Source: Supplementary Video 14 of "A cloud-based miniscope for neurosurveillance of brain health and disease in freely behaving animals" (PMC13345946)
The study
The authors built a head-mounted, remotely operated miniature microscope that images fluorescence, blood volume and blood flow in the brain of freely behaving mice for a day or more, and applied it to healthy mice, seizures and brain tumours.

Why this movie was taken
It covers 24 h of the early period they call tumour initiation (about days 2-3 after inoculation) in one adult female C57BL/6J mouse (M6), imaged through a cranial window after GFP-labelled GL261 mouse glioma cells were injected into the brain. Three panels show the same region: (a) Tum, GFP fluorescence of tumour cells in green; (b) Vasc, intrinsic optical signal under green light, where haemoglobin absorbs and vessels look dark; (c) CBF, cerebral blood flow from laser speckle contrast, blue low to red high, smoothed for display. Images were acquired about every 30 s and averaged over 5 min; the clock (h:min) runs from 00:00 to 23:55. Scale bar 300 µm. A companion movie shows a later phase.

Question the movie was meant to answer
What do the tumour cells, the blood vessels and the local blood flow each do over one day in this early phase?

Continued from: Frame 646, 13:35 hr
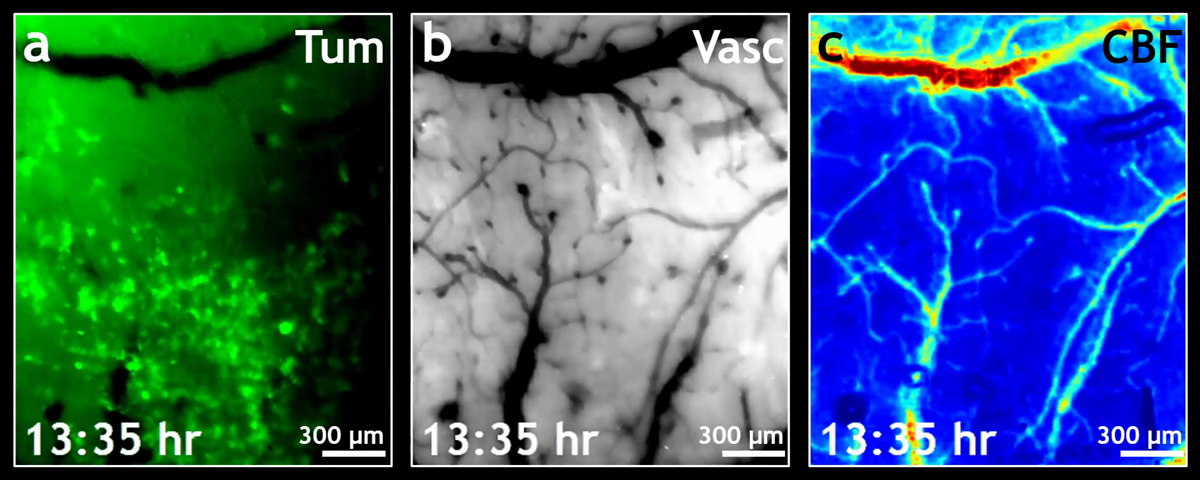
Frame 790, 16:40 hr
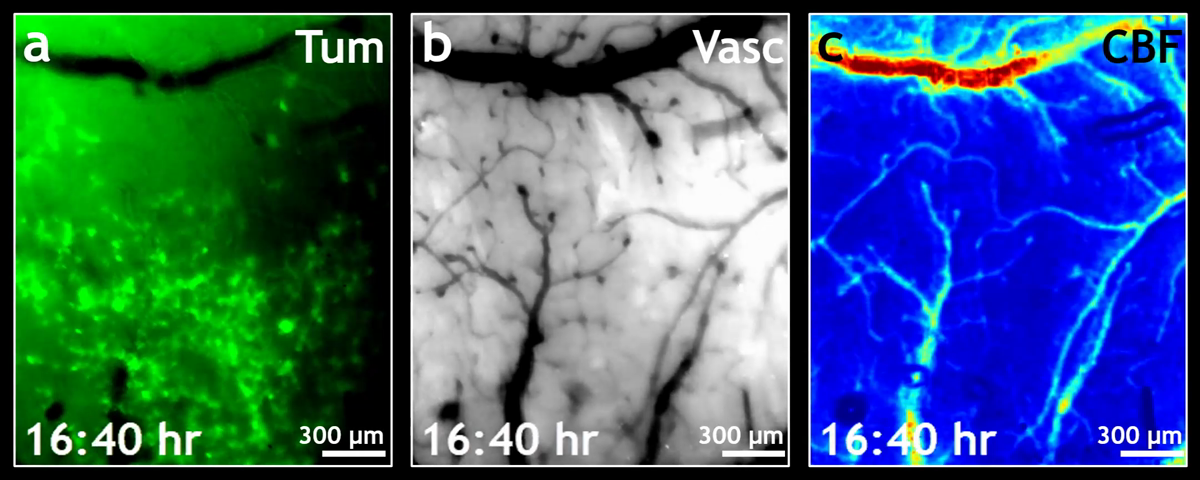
The cortex spent much of this interval at low perfusion, broken by three rises, and ends in a constricted, low-flow state. Around 14:00 the arterioles filled with little added flow; at 14:10-14:15 flow then rose to more than twice its resting level while they thinned and paled. At 15:15 flow and tissue haemoglobin rose together. From 15:50 flow climbed over three samples to a peak at 16:00, when the looping arterioles filled, the tissue absorbed more green light and flow was high in the central venous tree too; the surge eased at 16:05 and was over by 16:10.

Relaxed arteriolar smooth muscle fits the filled peak at 16:00. At 14:15 faster blood, neural demand or movement fits better. Arteriolar calibre alone therefore does not predict flow.

By 16:40 the looping arterioles are thinner and paler than at 13:35 and carry less flow, so resistance is probably raised, perhaps by noradrenaline during quiet wakefulness.

The glioma cells remain scattered over the same territory. Their GFP is brighter than at 04:25, when the tissue was similarly pale, so less blood absorption cannot be the whole reason. The glow has also risen in tumour-poor tissue, so out-of-focus or background light must contribute and growth is not shown.

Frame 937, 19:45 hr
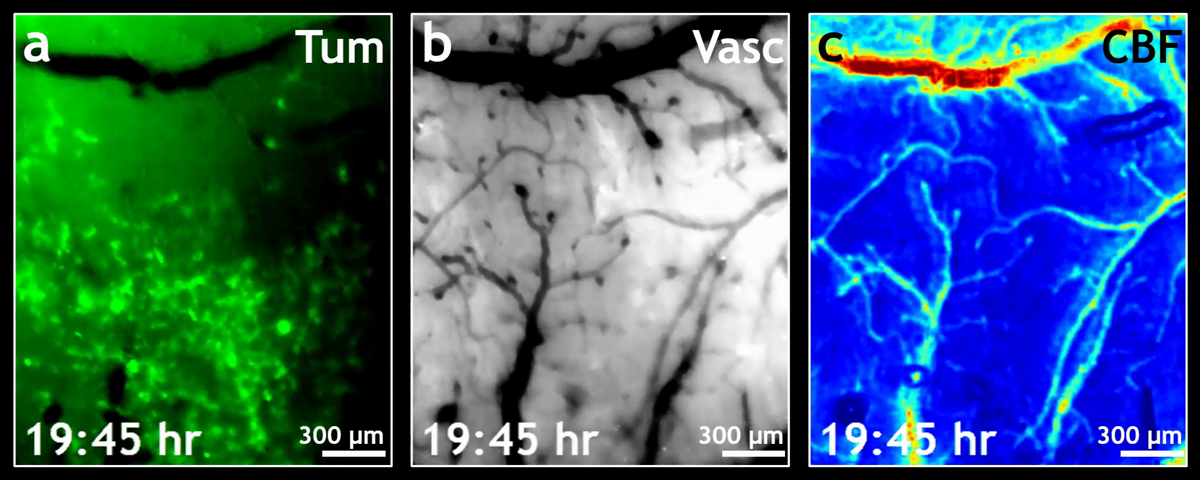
The cortex stayed near its low-perfusion range, with two sustained flow rises at 17:45-17:55 and 19:00-19:15 and brief arteriolar filling between them. Both rises reach arterioles, the central venous tree and the parenchyma, at about twice the resting level, but neither matches the strongest earlier surges. In the first, tissue haemoglobin rose at 17:50, then the tissue and arterioles paled at 17:55 while flow held up, so flow again outlasted filling. In the second, the arterioles were fullest at 19:00 and thinner by 19:05 with flow unchanged. Faster blood, neural demand or movement explains these later phases better than dilation. At 17:15 and 18:35 arterioles and tissue filled for one sample with only a small flow rise.

By 19:45 the looping arterioles are somewhat wider and darker than at 16:40, with only slightly more flow in them and little change in the tissue. Arteriolar smooth muscle has probably relaxed a little without a surge, perhaps in quiet sleep.

The glioma cells keep their territory, and I see no new vessels after nearly 20 hours. Cells around the outer vessel pair stand out more than in the first hours, but faint cells were there already and the glow has risen everywhere, so spread is not shown.

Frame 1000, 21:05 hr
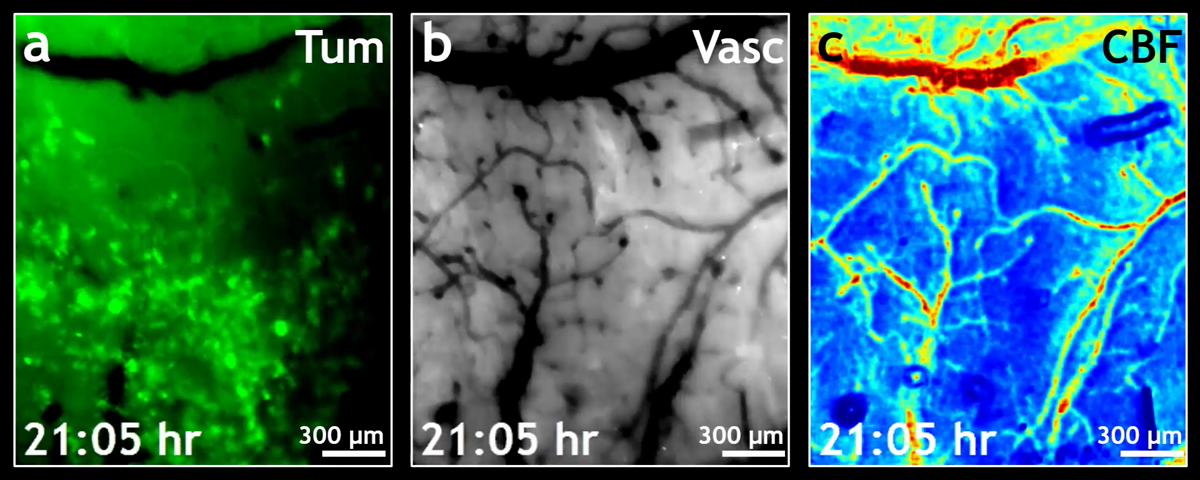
The cortex dipped to very low perfusion for about 45 min and then climbed into a surge, flow first and filling after. After a moderate rise at 20:00, flow fell by 20:05 and stayed low until 20:45, when even the looping arterioles carried little. At 20:50 flow was up across tissue and vessels with little added arteriolar filling. By 20:55 the arterioles and tissue had filled clearly, and by 21:05 they are wide and dark and the tissue absorbs much more green light. Tissue flow has stayed near the level reached at 20:55, while flow in the arterioles has edged higher.

Arteriolar smooth muscle has therefore probably relaxed mainly after 20:50, within one or two samples of the flow rise. The first step may partly be movement, since GFP detail also blurs then, perhaps during a spell of activity. Dilation driven by continued arousal would fit this short delay; sleep with REM starting so soon after would need a rapid change of state. Both remain guesses.

The glioma cells are sharp again at 21:05, in the same scattered territory, so the blur was not cell loss. Arterioles within that territory still dilate with the rest.

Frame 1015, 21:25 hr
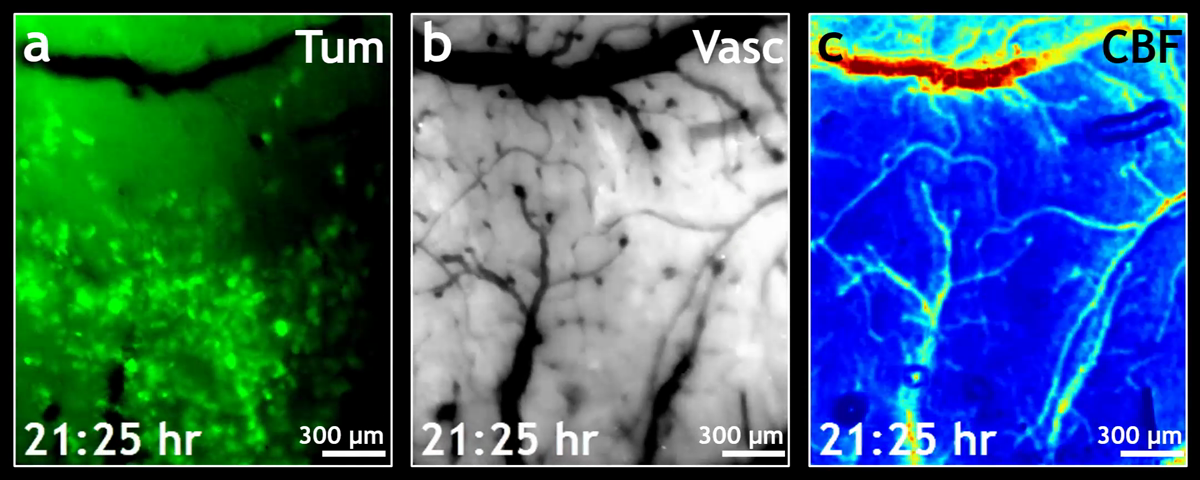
The cortex let this surge go slowly at first and then abruptly. From 21:05 to 21:20 the looping arterioles and the long branch thinned and paled step by step, and the tissue absorbed less green light, while parenchymal flow stayed raised. Flow in the central venous tree eased early. Only at 21:25 did flow collapse across tissue and vessels, as the arterioles narrowed further.

Arteriolar smooth muscle probably regained tone gradually, emptying the bed before flow finally dropped. As at 05:05, something kept the flow signal up during constriction, perhaps neural demand or movement in an active animal that then quieted.

Flow was raised in the sampled frames from 20:50 to 21:20, too long for one typical mouse REM bout, so I now favour sustained arousal, or REM followed by waking, over REM alone.

The central tree keeps most of its width with less flow. The glioma cells hold their scattered territory, and the slightly brighter GFP background fits less blood absorption.

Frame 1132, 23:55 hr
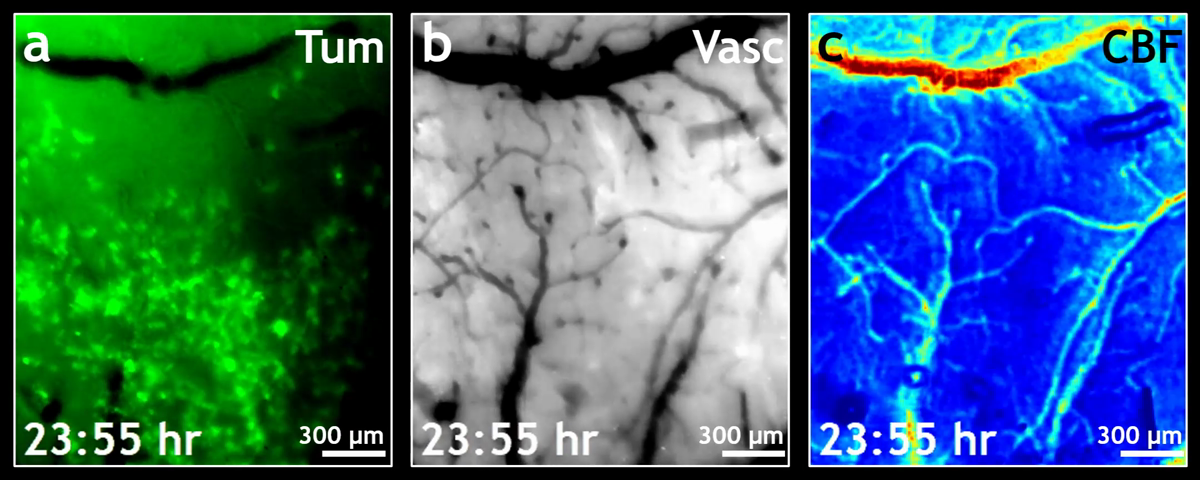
The cortex ends the day at low perfusion, after two moderate rises that differ in kind. From 22:05 to 22:15 flow rose across tissue and vessels while the looping arterioles stayed thin and pale, so faster blood or movement explains it better than dilation. At 23:05 these arterioles filled and the tissue absorbed more green light as flow rose, which fits relaxed arteriolar smooth muscle. By 23:30 flow had eased while the arterioles stayed fairly full, and by 23:55 they and the tissue had paled.

The central venous tree was slimmer and paler at 22:15 and 22:40, filled again by 23:05, and is slim again now. Venules therefore change their filling more than my earlier "nearly full width" suggested, probably passively.

The glioma cells still occupy their territory, but not in an identical pattern: bright spots match their first-hour shapes and neighbours much less closely than the vessels match theirs. Small movements, divisions, shape changes and losses could all contribute. The number of bright spots in the main territory is about the same as at the start.

The vessel tree is unchanged, with no visible tumour-driven vessels. Resting flow is lower than in the first hours, by about a quarter in displayed units, inside and outside the tumour territory alike, so this is not a local tumour effect.

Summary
Scattered GFP-labelled glioma cells lived in a cortex fed by its existing vessels. Arterioles set inflow through smooth-muscle tone, and venules mostly followed passively. Flow rose above its resting level about thirty times, across the whole field. Many rises came with arteriolar filling and added tissue haemoglobin, for example at 00:10, 01:15, 02:00, 03:30, 04:05, 05:00, 07:45, 08:20, 09:00, 11:20, 12:45, 13:10, 16:00 and 21:05. In others flow rose or persisted over thin arterioles, as at 05:35, 09:10-09:25, 14:15 and 22:05-22:15. Arterioles inside and outside the tumour territory responded alike, and a healthy-mouse recording from the same study shows similar recurring rises in flow and blood volume. Brain state is therefore the likely driver, though behaviour was not shown; in other mice, sleep dilates arterioles strongly and waking constricts them (PMC7758068).

Two slow trends run beneath these cycles. Resting tissue flow fell by about a quarter in displayed units, and the strongest surges came before 08:30. GFP brightness was steady for about eight hours, then climbed, but it climbed in tumour-poor tissue too. The vessel tree kept its layout, and no new vessels were visible.

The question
The movie answers it partly. The tumour cells kept roughly the same territory, with about as many bright spots in its main part at the end as at the start (118 and 114). GFP brightness rose about 30% there and about 20% in tumour-poor tissue, while the contrast of the spots did not rise. Growth is therefore neither shown nor excluded, since dividing cells can overlap and faint cells can rise into view. A companion map of tumour-occupied area in the same animal does increase over the day, but brighter glow could raise such a measure. The cell pattern did change locally while the vessels did not, so cells probably moved, divided, changed shape or died in place. The vessels kept their branching, while arteriolar filling rose and fell reversibly (01:15 against 01:25; 08:20 against 08:30). Flow fluctuated across the field, which is the clearest result. Its slow decline affected tissue inside and outside the tumour territory, so I cannot attribute it to the tumour; time of day, activity or a gradual loss of optical quality are alternatives.

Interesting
1. Flow and blood volume often separate. Flow outlasted filling at 05:05, 06:45, 09:10-09:25, 17:55 and 21:15-21:20, and led it at 05:35 and 20:50. Neural demand could persist after vascular tone recovers, or movement could raise the speckle signal. The averaged images are hardly blurrier in these episodes than in filled surges, but that does not exclude movement within an exposure. I am confident of the mismatch, not its cause; EEG, EMG and accelerometry could test it.

2. The central, probably venous, trunk is slimmer and carries less apparent flow at 23:55 than at 00:00. Its slimming is reversible, since it was as slim at 05:30 and refilled at 23:05, and its flow fell no more than that of the arterioles. Reduced inflow explains this better than compression by tumour cells. Confidence is moderate; state-matched averages and sham-injected mice would help.

3. The tumour's local pattern loosens from its starting arrangement over the day, while vessel landmarks stay matched. Short-range migration and turnover within a stable territory would explain it. Confidence is moderate, because shifts are near the measurement limit of about 10 µm and the glow changes too; two-photon tracking with a nuclear label would separate movement from division and death.

